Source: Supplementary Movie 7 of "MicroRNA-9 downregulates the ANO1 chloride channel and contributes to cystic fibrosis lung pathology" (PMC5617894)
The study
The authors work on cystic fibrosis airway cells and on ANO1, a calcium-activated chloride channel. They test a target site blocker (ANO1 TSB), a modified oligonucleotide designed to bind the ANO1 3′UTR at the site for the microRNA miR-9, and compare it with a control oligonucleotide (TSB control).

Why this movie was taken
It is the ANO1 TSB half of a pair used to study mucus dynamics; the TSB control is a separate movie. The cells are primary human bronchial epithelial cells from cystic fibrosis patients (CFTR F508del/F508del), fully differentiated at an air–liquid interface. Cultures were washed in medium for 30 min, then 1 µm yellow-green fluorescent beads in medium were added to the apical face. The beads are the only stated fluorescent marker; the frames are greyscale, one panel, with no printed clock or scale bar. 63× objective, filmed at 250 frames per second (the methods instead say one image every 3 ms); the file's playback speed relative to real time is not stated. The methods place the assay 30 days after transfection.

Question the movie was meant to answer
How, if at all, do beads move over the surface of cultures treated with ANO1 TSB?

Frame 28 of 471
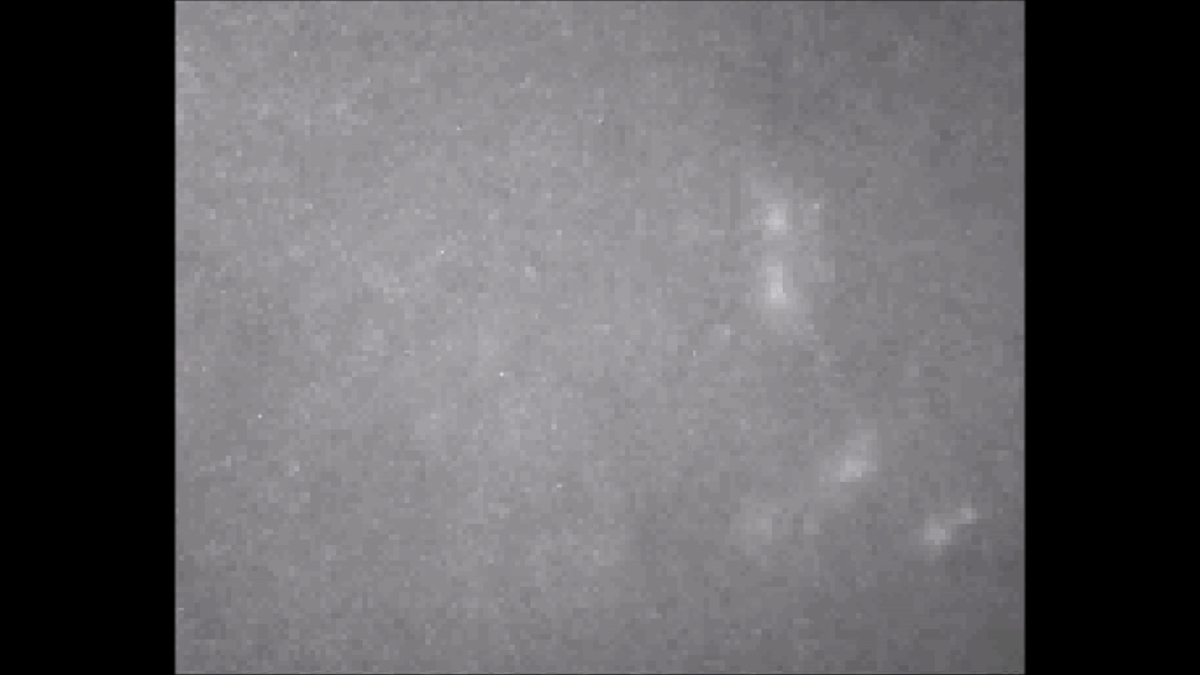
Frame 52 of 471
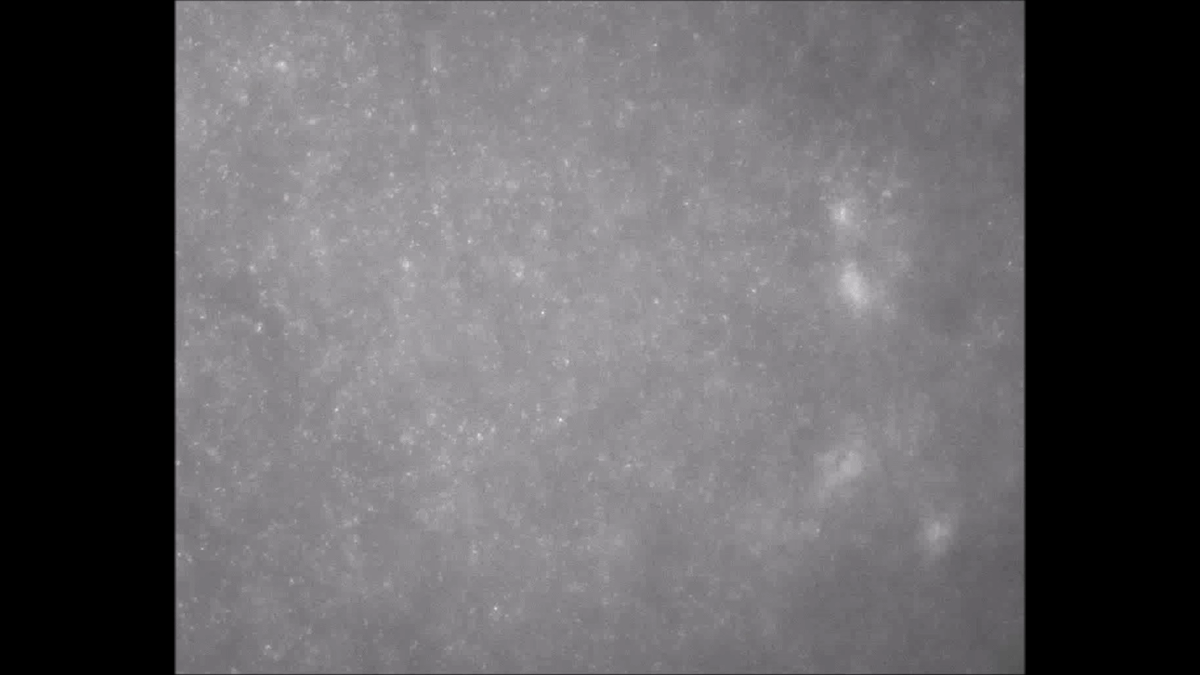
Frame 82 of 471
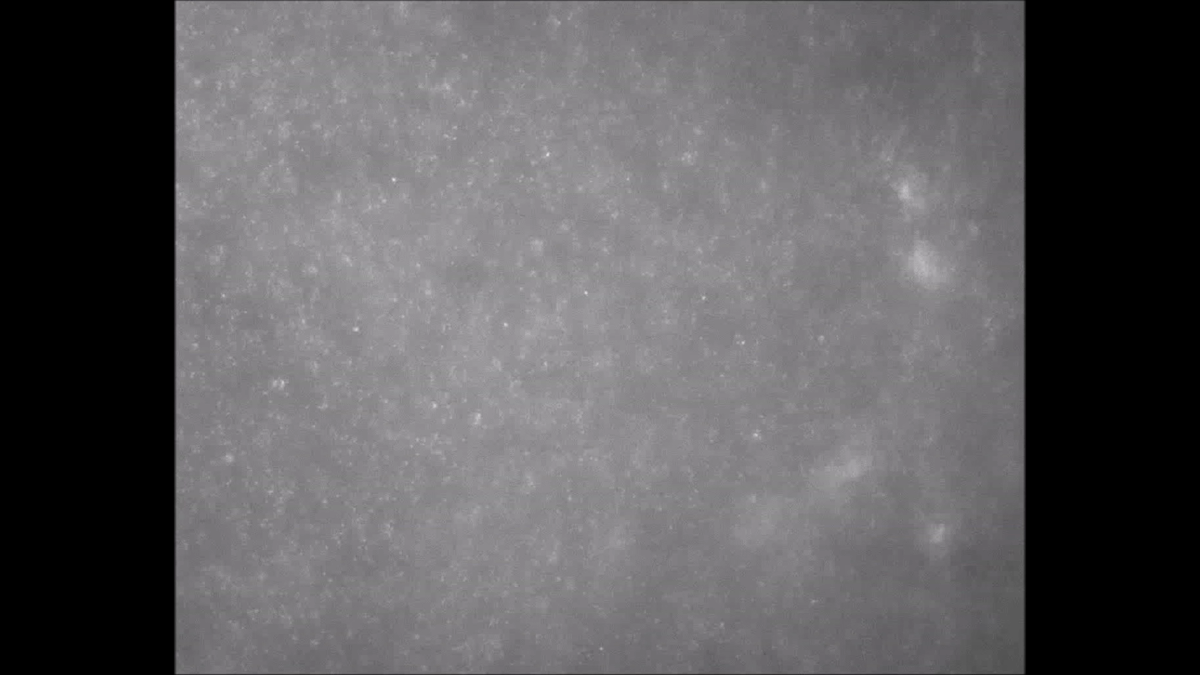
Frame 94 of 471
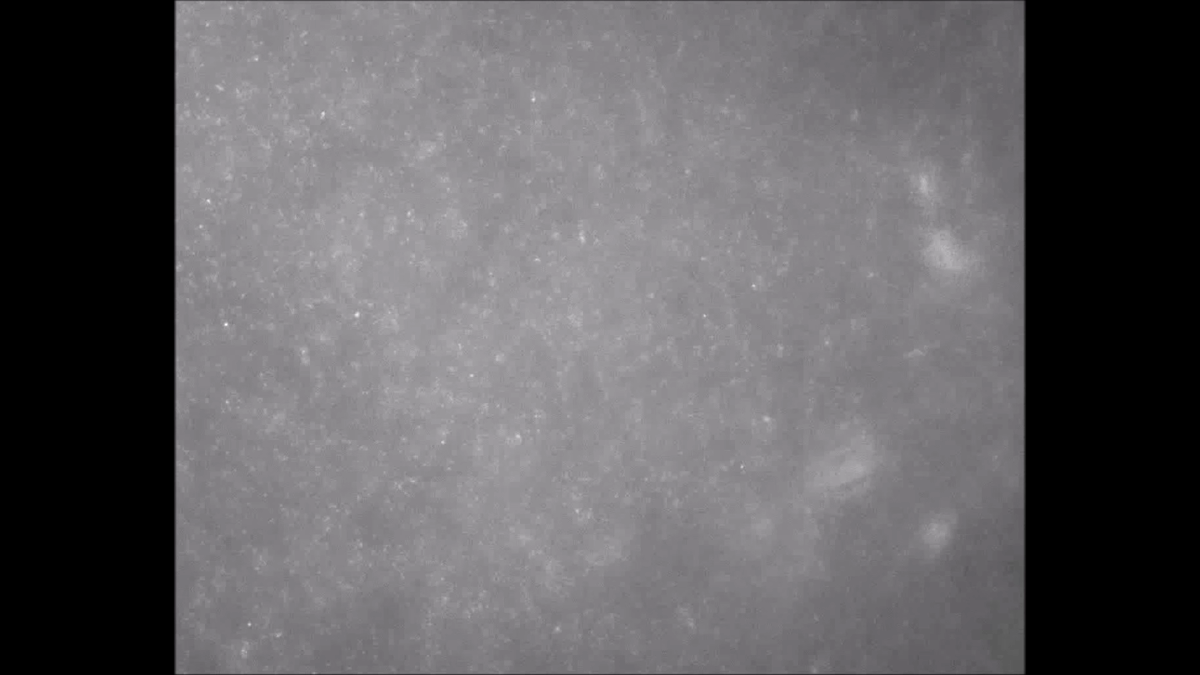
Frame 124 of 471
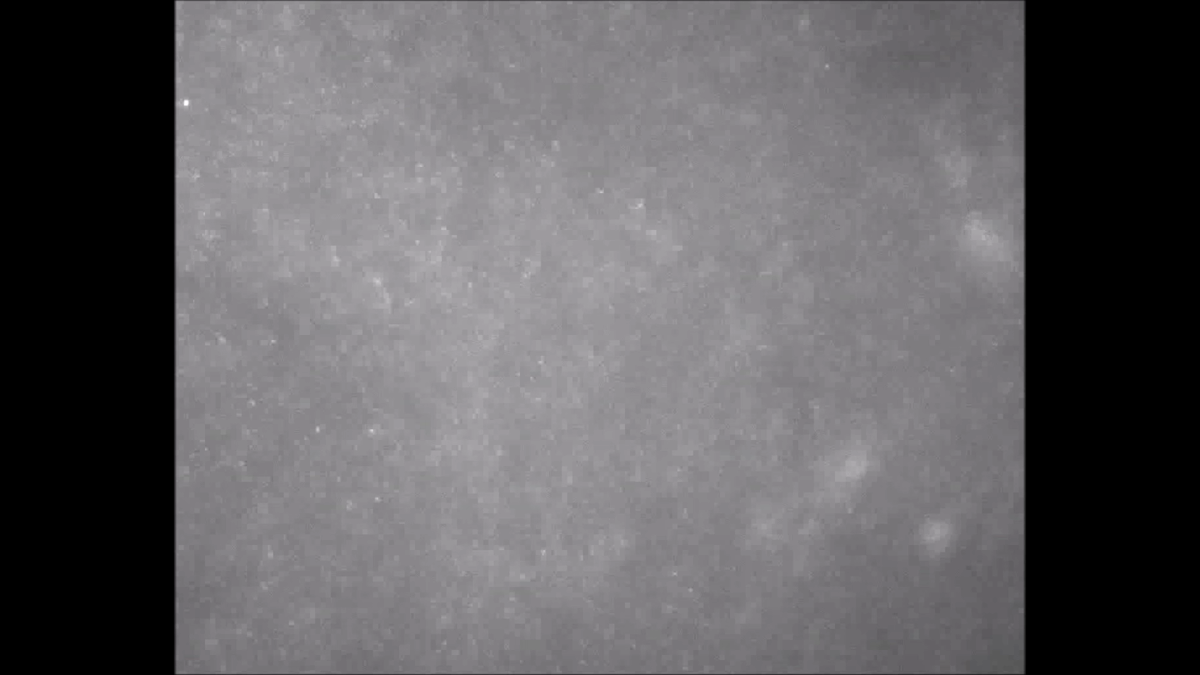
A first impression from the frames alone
The raft slows the fluid well beyond its visible body, and flow there recovers once it leaves. Seen (earlier notes): fine beads around the raft moved at about the raft's own pace. After it left (gone by about frame 190) beads in the same area moved about twice as fast, while distant beads hardly changed. Inference: an invisible gel much wider than the two bright lobes held back its surroundings, or the raft was pressing on cilia or shielding fluid from them. If so, the visible mass understates the size of the mucus obstacle, and clearing one raft restores local transport. A single raft in one field cannot separate these causes from a coincidental local change in drive.

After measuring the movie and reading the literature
Slow beads beside a mucus raft speed up
In one movie of cultured cystic fibrosis airway cells, beads in one patch near a drifting clump start much slower than elsewhere and speed up two-fold or more in the patch's core as the clump moves off, but whether the clump was the brake cannot be told.

Airway mucus is carried by cilia, and in cystic fibrosis parts of it stick. The first reader saw slow beads around a two-lobed raft, faster beads there after it left, and proposed that the raft was the brake. The test that would settle this, bead speed on all sides of the moving raft, cannot be done here: too few beads are readable on its right. Mucus and cilia are unlabelled. So the cause is untested, in a single event in a single movie.

What is seen is solid. Each image is stored three times, leaving 157 distinct images, and frames before about 49 are too compressed to use. After that, speed relative to distant beads rose at 24 of 24 sites across the zone, at least two-fold at 9. Six of seven distant sites stayed within about 10% where readable; one fell about 15%. Displacement grows with lag, as real motion should. Recovery began around u37-42, while the raft was still in view.

Does the slow zone belong to the raft? The evidence is mixed. In 13 of 13 windows the slowest readable site stayed at x598-648 while the raft moved about 130 px to the right. The area later remained a shallow minimum and slowed again with no raft, and a second clump passed at about 20 px per image while flow was rising. That favours a fixed patch. Against it, the search ended at x648 and five minima lay on that edge; the minimum later sat at x548. A wider map shows the largest deficit shifting right, from x576 to x704, as the raft moved. Core recovery was nearly simultaneous, at u44-50 in 8 of 9 sites, but several sites to the left and below were earlier, as a retreating edge would give. Both raft lobes stalled and stepped back about 2 px just before recovery, a weak hint of a tether.

I put a place-bound patch at about 45% and a tether at about 30%. In the control movie 47 of 57 tiles varied 1.8-fold or less, but 10 varied more, mostly at very slow sites, and passing clumps were not tested. So large changes at slow sites are not unique to this movie.

The paper reports average speeds and pooled tracks only. The nearest paper opened, PMC5596833, already describes slow, probably anchored mucus beside faster beads. What remains new is one ambiguous local recovery.

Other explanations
1. Unseen mucus tied to both raft and surface, then released, about 30%. For: zone trails the raft; raft slows from 6.4 to 2.8 px; both lobes stall and step back about 2 px at u34-37, just before recovery starts. Against: that step is near tracking precision; no strand is seen across the gap.
2. Gel halo carried by the raft, about 12%. For: site to the east shares raft speed, filaments move with it, deficit map shifts rightward. Against: core slower than the raft; speed graded rather than one block.
3. Raft pressing on cilia or shielding fluid, about 8%. For: departure timing. Against: deepest slowing is behind the raft and half-recovery comes when it is about 200 px away.
4. Compression or focus artefact after frame 49, about 5%. Against: lag test; texture contrast in the zone steady at 1.95-2.5; distant sites nearly flat. For: the smallest speeds may be biased to zero.

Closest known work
Nearest, PMC5596833 (opened): piglet tracheal mucus bundles move slower than beads in the surface liquid, proposed to be anchored at many surface sites by MUC5AC. Left as new: one time-resolved case of bead speed changing locally in a human CF culture; not a mechanism.
PMC8620232 (opened): threads barely visible except through beads; larger assemblies slower. No local recovery in the passages read.
PMC9060506 (opened): elastic strands hold and recoil particles in CF pigs. Centimetre scale, large recoil.
PMC5799192 (opened): swirls in bronchial cultures set by cilia orientation, many rotating rigidly, hence slow centres (inference). No recovery in the passages read.
PMC13345036: search listing only, not opened.

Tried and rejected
Frames before 49: rejected, compression. Repeated images: one kept per triplet. Whole-field change: a brief common rise near u56-60, removed by dividing by reference. Raft texture: masked. Moving recovery front: not resolved, with some early sites on the left and below. Raft tracking near the field edge (after about u48) and automatic clump tracking after u72 were not used. Not run: distance map around the raft, matched clump passages in the control, velocities in the trachea movies.

